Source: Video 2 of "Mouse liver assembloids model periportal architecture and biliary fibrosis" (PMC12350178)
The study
The authors grow organoids from adult mouse hepatocytes (HepOrgs) in Matrigel and combine them with bile duct cells and portal mesenchyme to model the region around the portal vein. HepOrgs come in two shapes, smooth spherical ("ball") and folded ("bubbly/grape-like"), which the authors compare.

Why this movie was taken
It is part of the functional comparison of the two shapes; this one is of a ball-shaped HepOrg at passage 2, without bile duct or mesenchymal cells added. The dye 5-CFDA (5 µM) was added one frame after imaging began. It generally becomes fluorescent when cleaved by enzymes inside cells. Single panel, maximum-intensity projection, probably light-sheet. Only the dye signal is shown, in false colour: dark blue is low, then green, yellow and red, with white highest. The printed clock runs from 30 to 690 min. Scale bar 50 µm. Several objects may appear in the field; the paper does not say which is the ball-shaped HepOrg. Genotype is not stated.

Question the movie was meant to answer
How does 5-CFDA signal in a ball-shaped HepOrg behave over time, and where is it?

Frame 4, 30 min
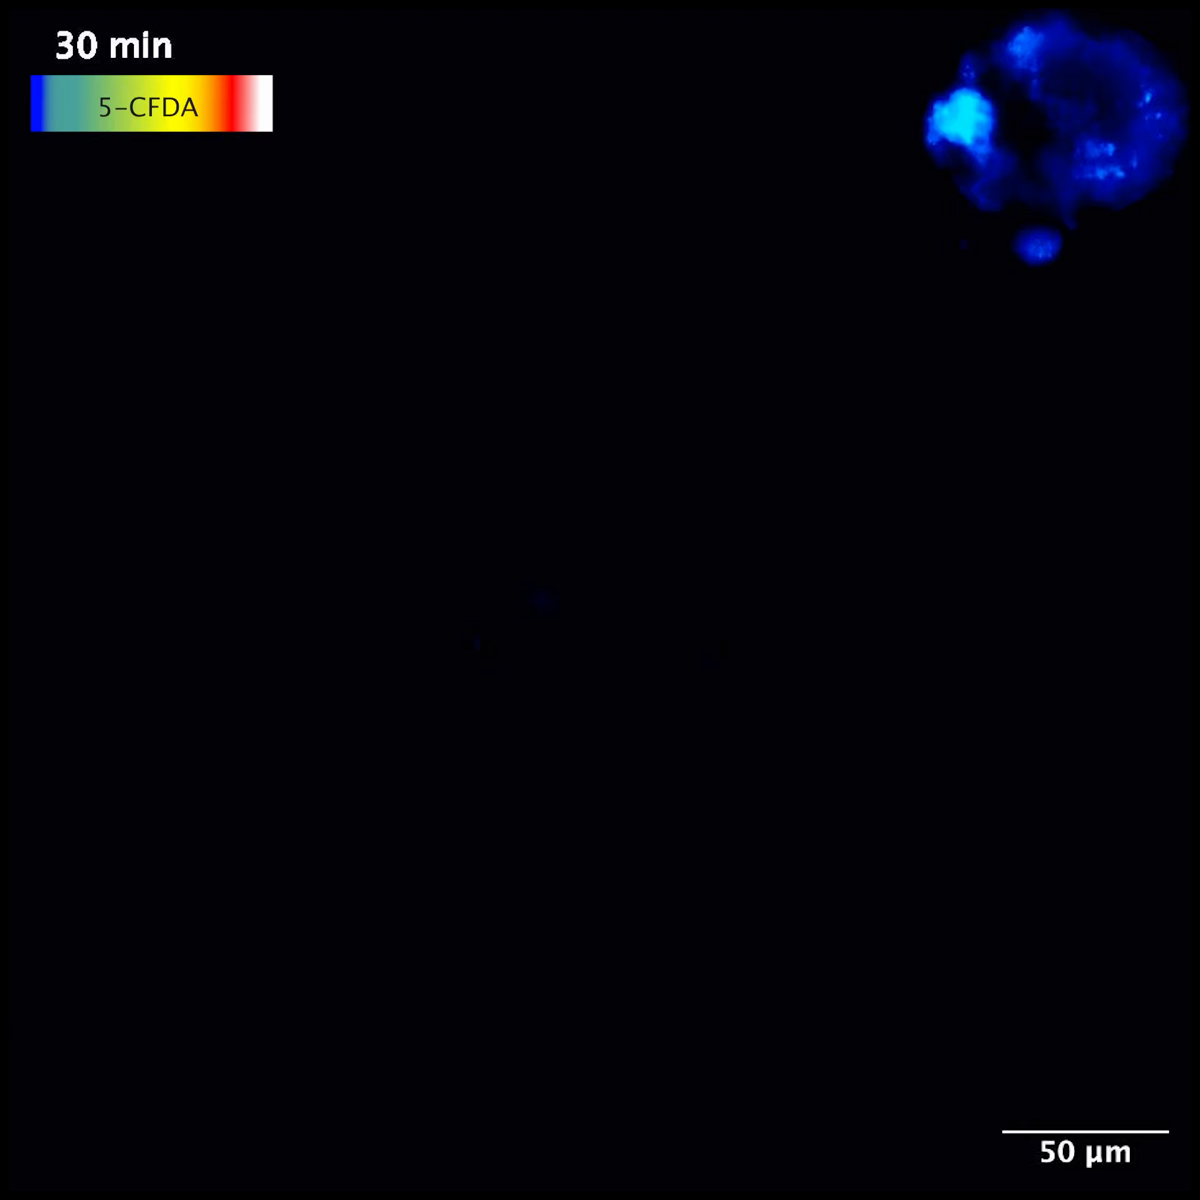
Adult mouse hepatocytes in Matrigel build the organoid. Hepatocytes are polarised: the basal membrane faces the surroundings, while apical membranes of neighbouring cells enclose bile canaliculi, sealed by tight junctions. Uncharged 5-CFDA diffuses into cells, where esterases cut it to fluorescent carboxyfluorescein, a charged anion that crosses membranes poorly. Other hepatocyte organoids secrete the product of the closely related dye CDFDA, used as an MRP2 probe, into their lumens (PMC13039810); carboxyfluorescein probably follows, and basal pumps may return some to the medium. The movie therefore probes three steps in turn: uptake and cleavage, export, and retention in a sealed space. Signal filling the cells would show only the first; concentration in a lumen or canalicular network would argue for all three.

The field is dark at 0 min and only the brightest patch is barely detectable at 15 min, so the signal at 30 min is early dye product rather than autofluorescence. It is still low and uneven. A rounded cluster about 75 µm across has weak diffuse signal, scattered puncta and one brighter patch about 20 µm wide, roughly hepatocyte-sized, so its cells differ. A separate body about 12 µm across could be a single cell. Dark areas inside the cluster might be lumen or poorly labelled cells. Mid-field, barely visible specks may mark a structure that has not yet loaded. No canaliculus-like network is visible. The bright patch could be a cell with high esterase activity or a damaged one.

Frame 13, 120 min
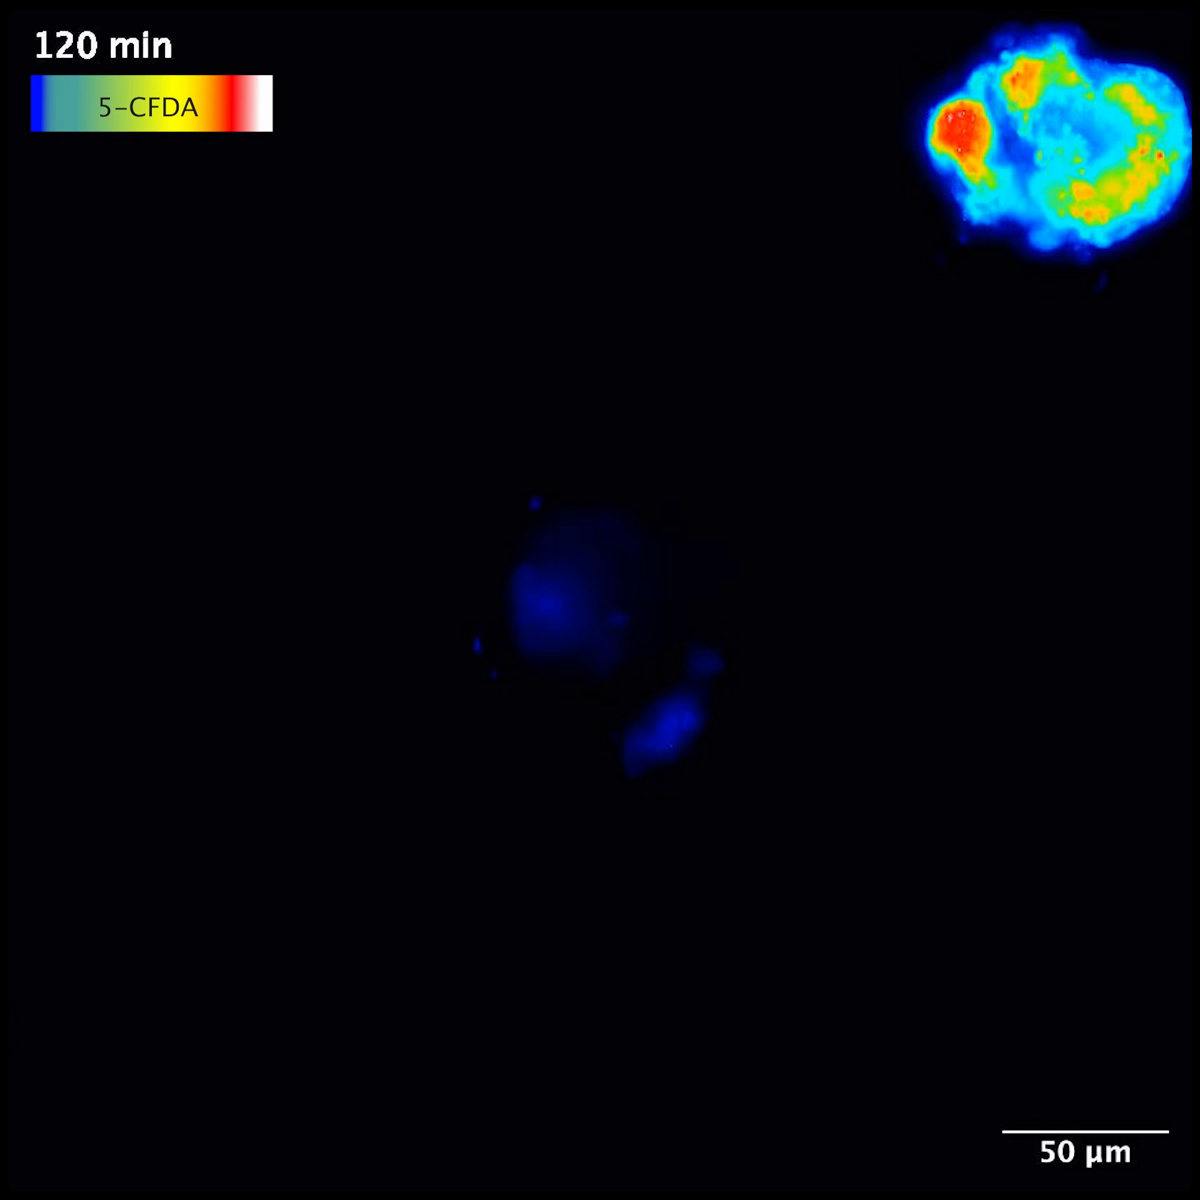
The cluster's cells are converting 5-CFDA faster than they lose the fluorescent product. Signal rises throughout, with a large early jump by 60 min and a steadier climb afterwards. The bright patch's continued gain argues against a leaky, dead cell. A second focus and a crescent just inside the margin also intensify, while the centre stays lower. That fits retention in wall cells better than a filled central lumen, although the projection cannot exclude small canaliculi. The small body stays within about 3 µm of where it was, and the cluster's margin comes to meet it, probably through swelling or drift of the cluster plus dim cells becoming visible.

Mid-field, a smooth, rounded structure about 45 µm across and an elongated neighbour load slowly and remain faint. The rounded one, possibly the ball-shaped HepOrg, has diffuse signal stronger on one side. One dim spot a few micrometres wide lies beside that brighter side, but no large lumen has filled. Poor dye access, low esterase activity or rapid efflux could each explain the low signal.

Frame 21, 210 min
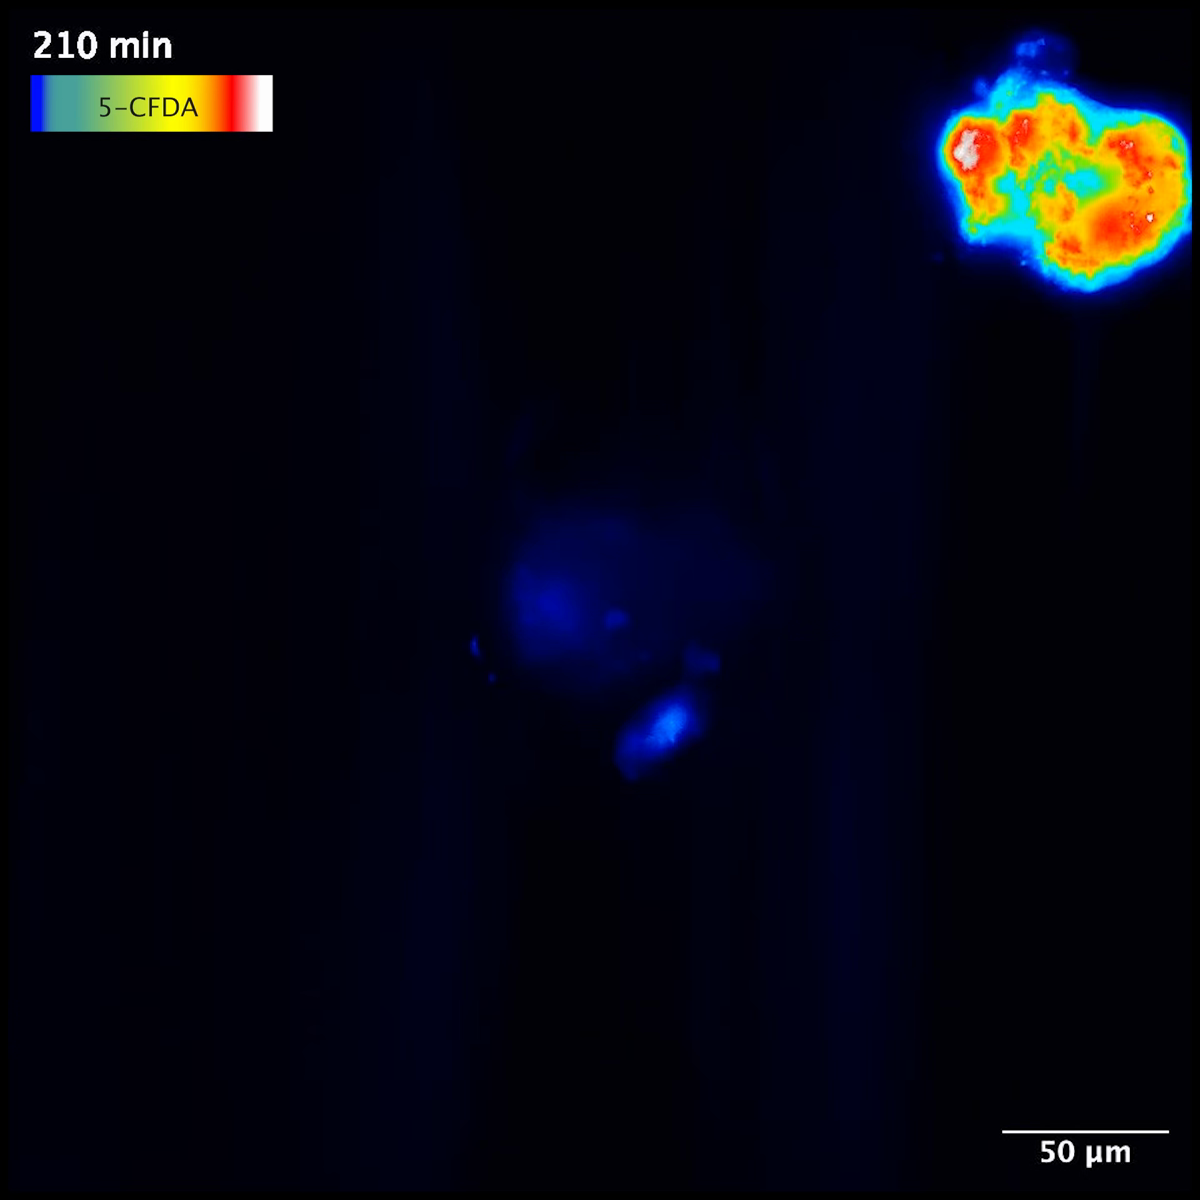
The cluster's cells still make carboxyfluorescein faster than they lose it. The crescent has broadened into a nearly continuous high-signal band around a lower, shrinking centre, so the product is still mainly in the wall rather than pooled in a central lumen. The first bright patch reaches the top of the scale at about 135 min, and its top-of-scale area levels off after about 165 min, although the display limit could hide further gain there. The cluster also shifts roughly 10 µm and becomes more lobed, leaving faint material at its trailing edge, while its advancing margin covers the small body. Mid-field structures stay put, so this is local movement, perhaps contraction, rearrangement or loosening in the gel.

The rounded mid-field structure gains little on its brighter side, but its dimmer part now emerges and makes it about 75 µm across. Its signal remains diffuse apart from the same small dim spot, while its elongated neighbour brightens more. Faint fluorescence also rises outside the structures, probably from exported product or spontaneous dye hydrolysis, although light-sheet striping makes its distribution unreliable.

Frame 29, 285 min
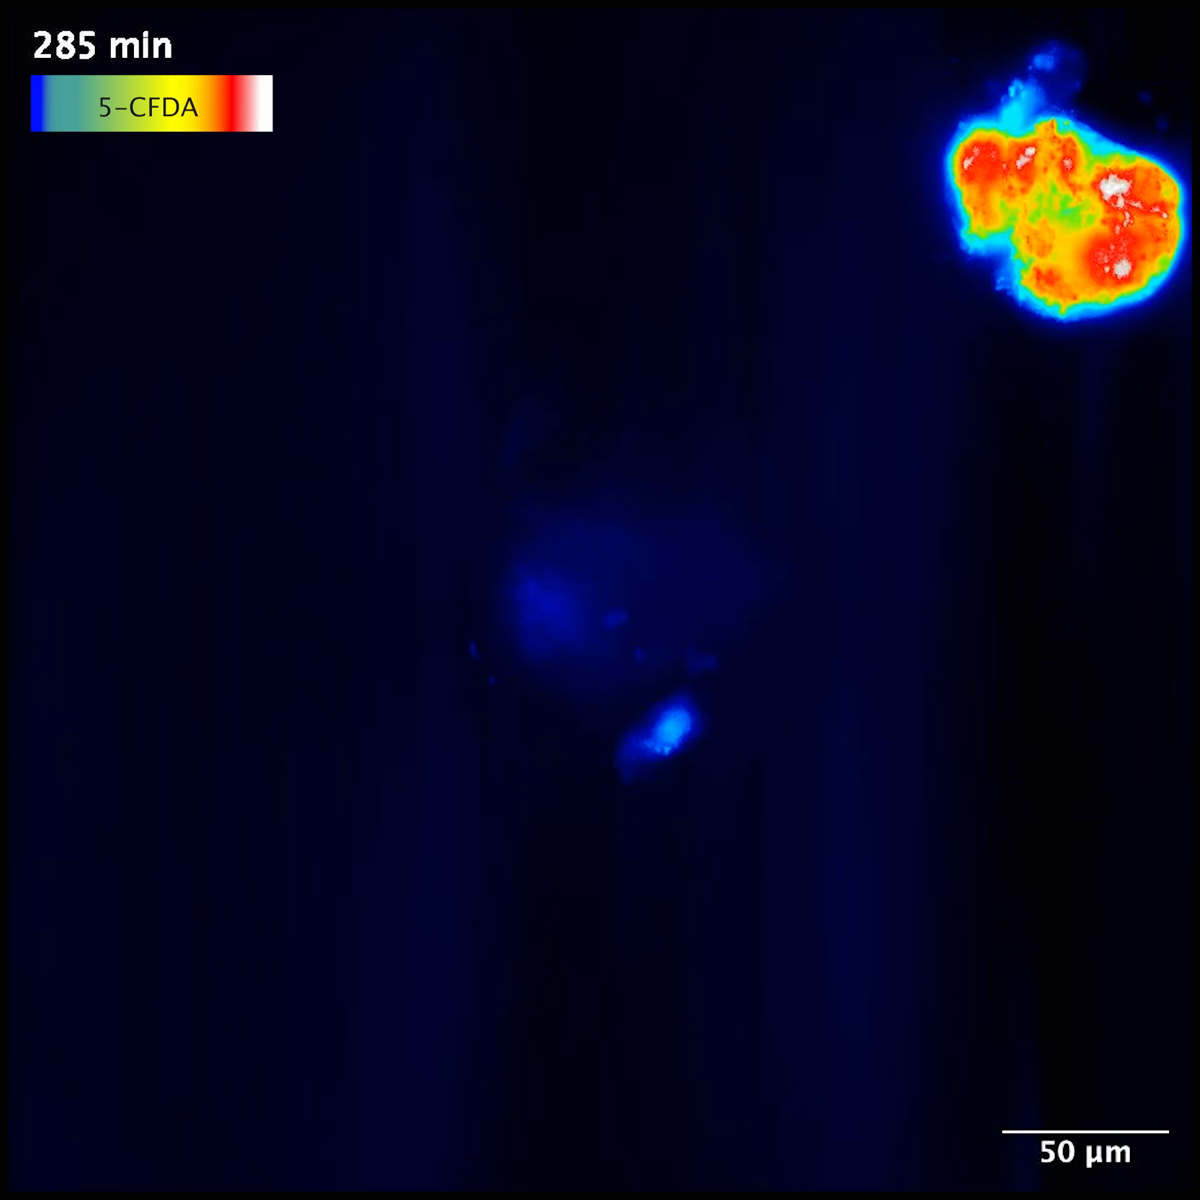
The cluster's cells continue to gain carboxyfluorescein, but some of it is now concentrating into small foci within the wall. In the lobe opposite the first bright patch, scattered spots at 210 min grow by 240 min into irregular foci, one already trailing a thin streak. By 285 min that streak is branched and about 15-20 µm long, with one arm running toward the outer margin. This is the first pattern resembling short canaliculi between cells, as expected if hepatocytes export the product into sealed apical spaces. Without a membrane or MRP2 marker, loaded vesicles or overlapping cells in the projection remain possible.

The first patch peaks, then loses most of its top-of-scale area after about 255 min, while narrow foci remain there and beside it. Its cells may now export faster than they cleave dye, although leakage or rotation could contribute. The cluster moves about another 10 µm, and its low-signal centre continues to fill in.

The rounded mid-field structure barely changes, keeping only its one small dim spot and no filled lumen. Its elongated neighbour concentrates signal at one end, with only a small further gain.

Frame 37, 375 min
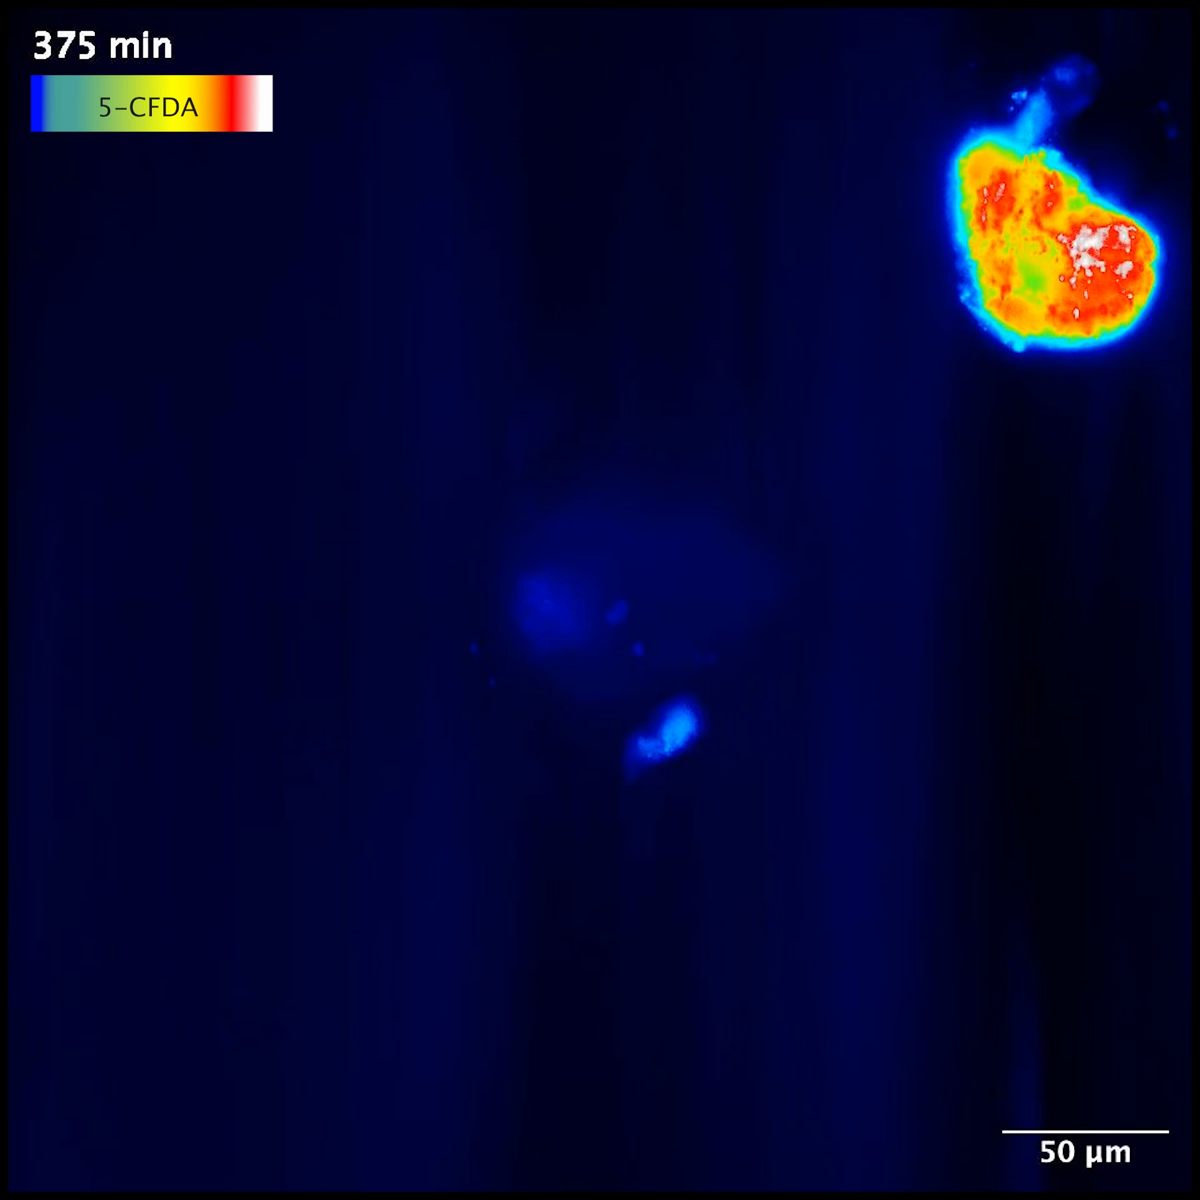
The cluster's mean signal has levelled off since about 285 min, so its cells now lose carboxyfluorescein about as fast as they make it, perhaps because the 5-CFDA supply is running down. The lobes diverge. In the opposite lobe, a beaded chain about 25 µm long links the two main foci at 300-330 min, the most canaliculus-like pattern so far, while the arm toward the margin rounds into a third focus. The chain then breaks: one focus spreads into a patchwork about 20 µm wide and the other shrinks to specks. Brief filling of small apical spaces between cells would fit, but so would vesicle loading or cells overlapping in projection. In the first-patch lobe, a focus beside the original patch grows until about 315 min, then thins to narrow streaks.

The cluster also shifts about 12 µm, its area shrinks by roughly 8% and the notch between its lobes smooths out, suggesting compaction or rotation, which could by itself bring foci together in projection. A strand ties it to the faint material left at its trailing edge. Its low-signal centre nearly fills by 330 min, and a new low area then opens about 10 µm away, closer to the advancing margin.

The rounded mid-field structure remains faint, with no filled lumen; its elongated neighbour has also plateaued, still brightest at one end.

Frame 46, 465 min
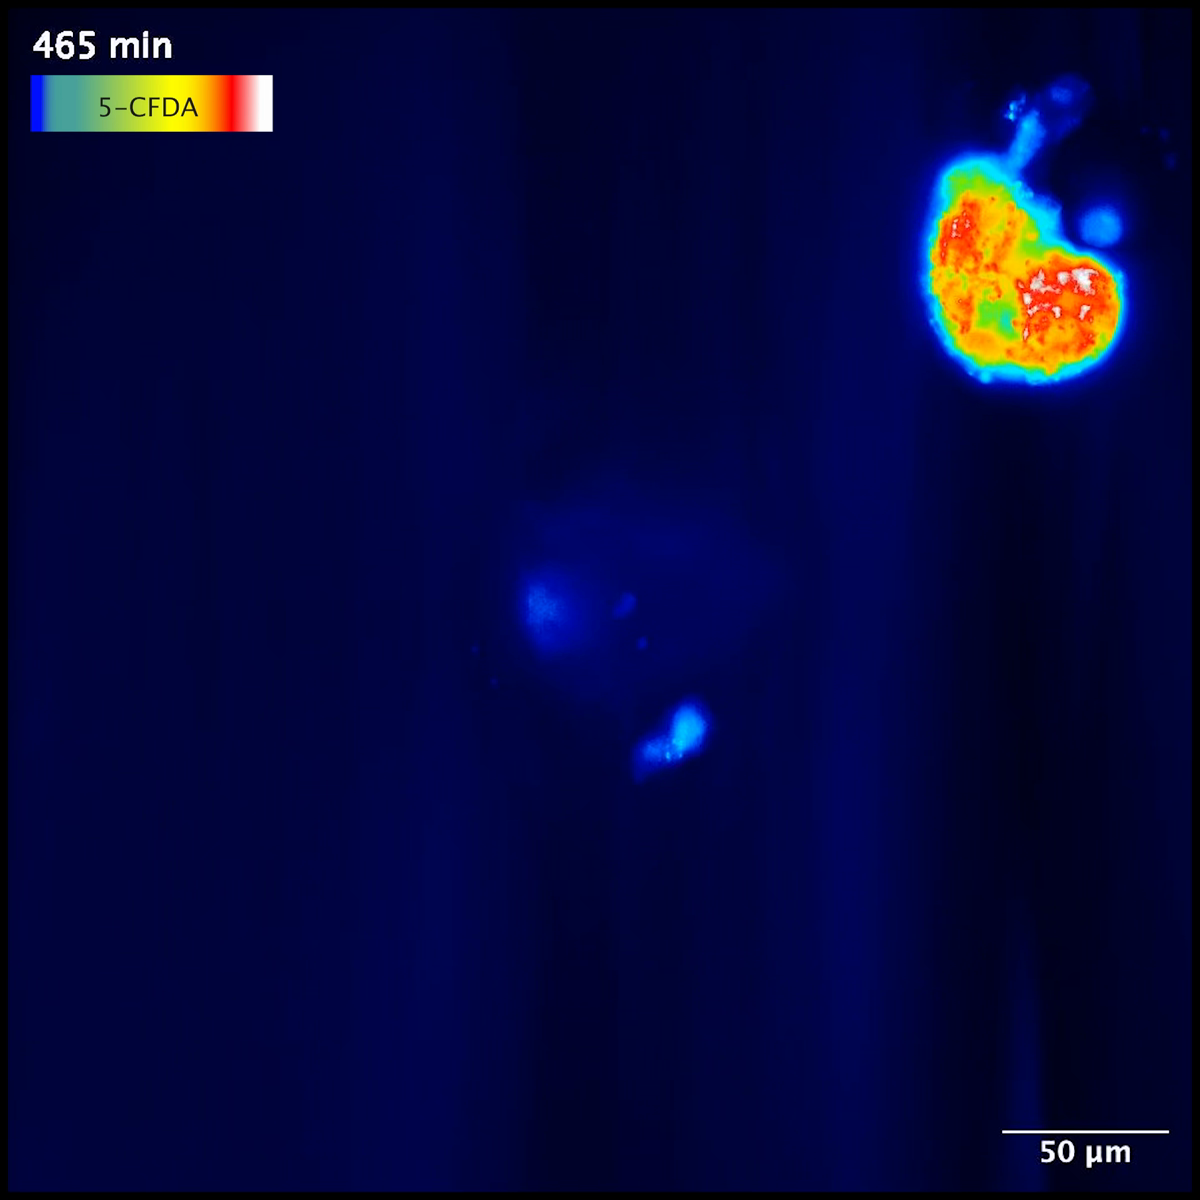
The cluster's cells have probably passed from balance to slow net loss of carboxyfluorescein, and the loss is patchy. Signal drops at the tip of the first-patch lobe and in the new low area, which about doubles by 420-435 min rather than filling as a sealed lumen would. In the opposite lobe, the foci first merge into a larger patch, biggest at about 405-420 min, then break into short, separate pieces by 465 min, still without a connected canaliculus-like network. Narrow foci persist in the first-patch lobe, so its decline has stalled there.

The cluster moves about 13 µm and its notch reopens, so the earlier smoothing was not lasting compaction. A rounded, evenly loaded body about 13 µm wide emerges from the notch from about 405 min and lags behind. It is probably a cell uncovered or shed by the cluster, though a large bleb is possible. It might be the similar-sized body the cluster covered before 210 min, since it appears about 25 µm from that place, but it was hidden too long to follow.

The rounded mid-field structure gains a brighter patch on its already stronger side, suggesting slow local loading, not a filled lumen.

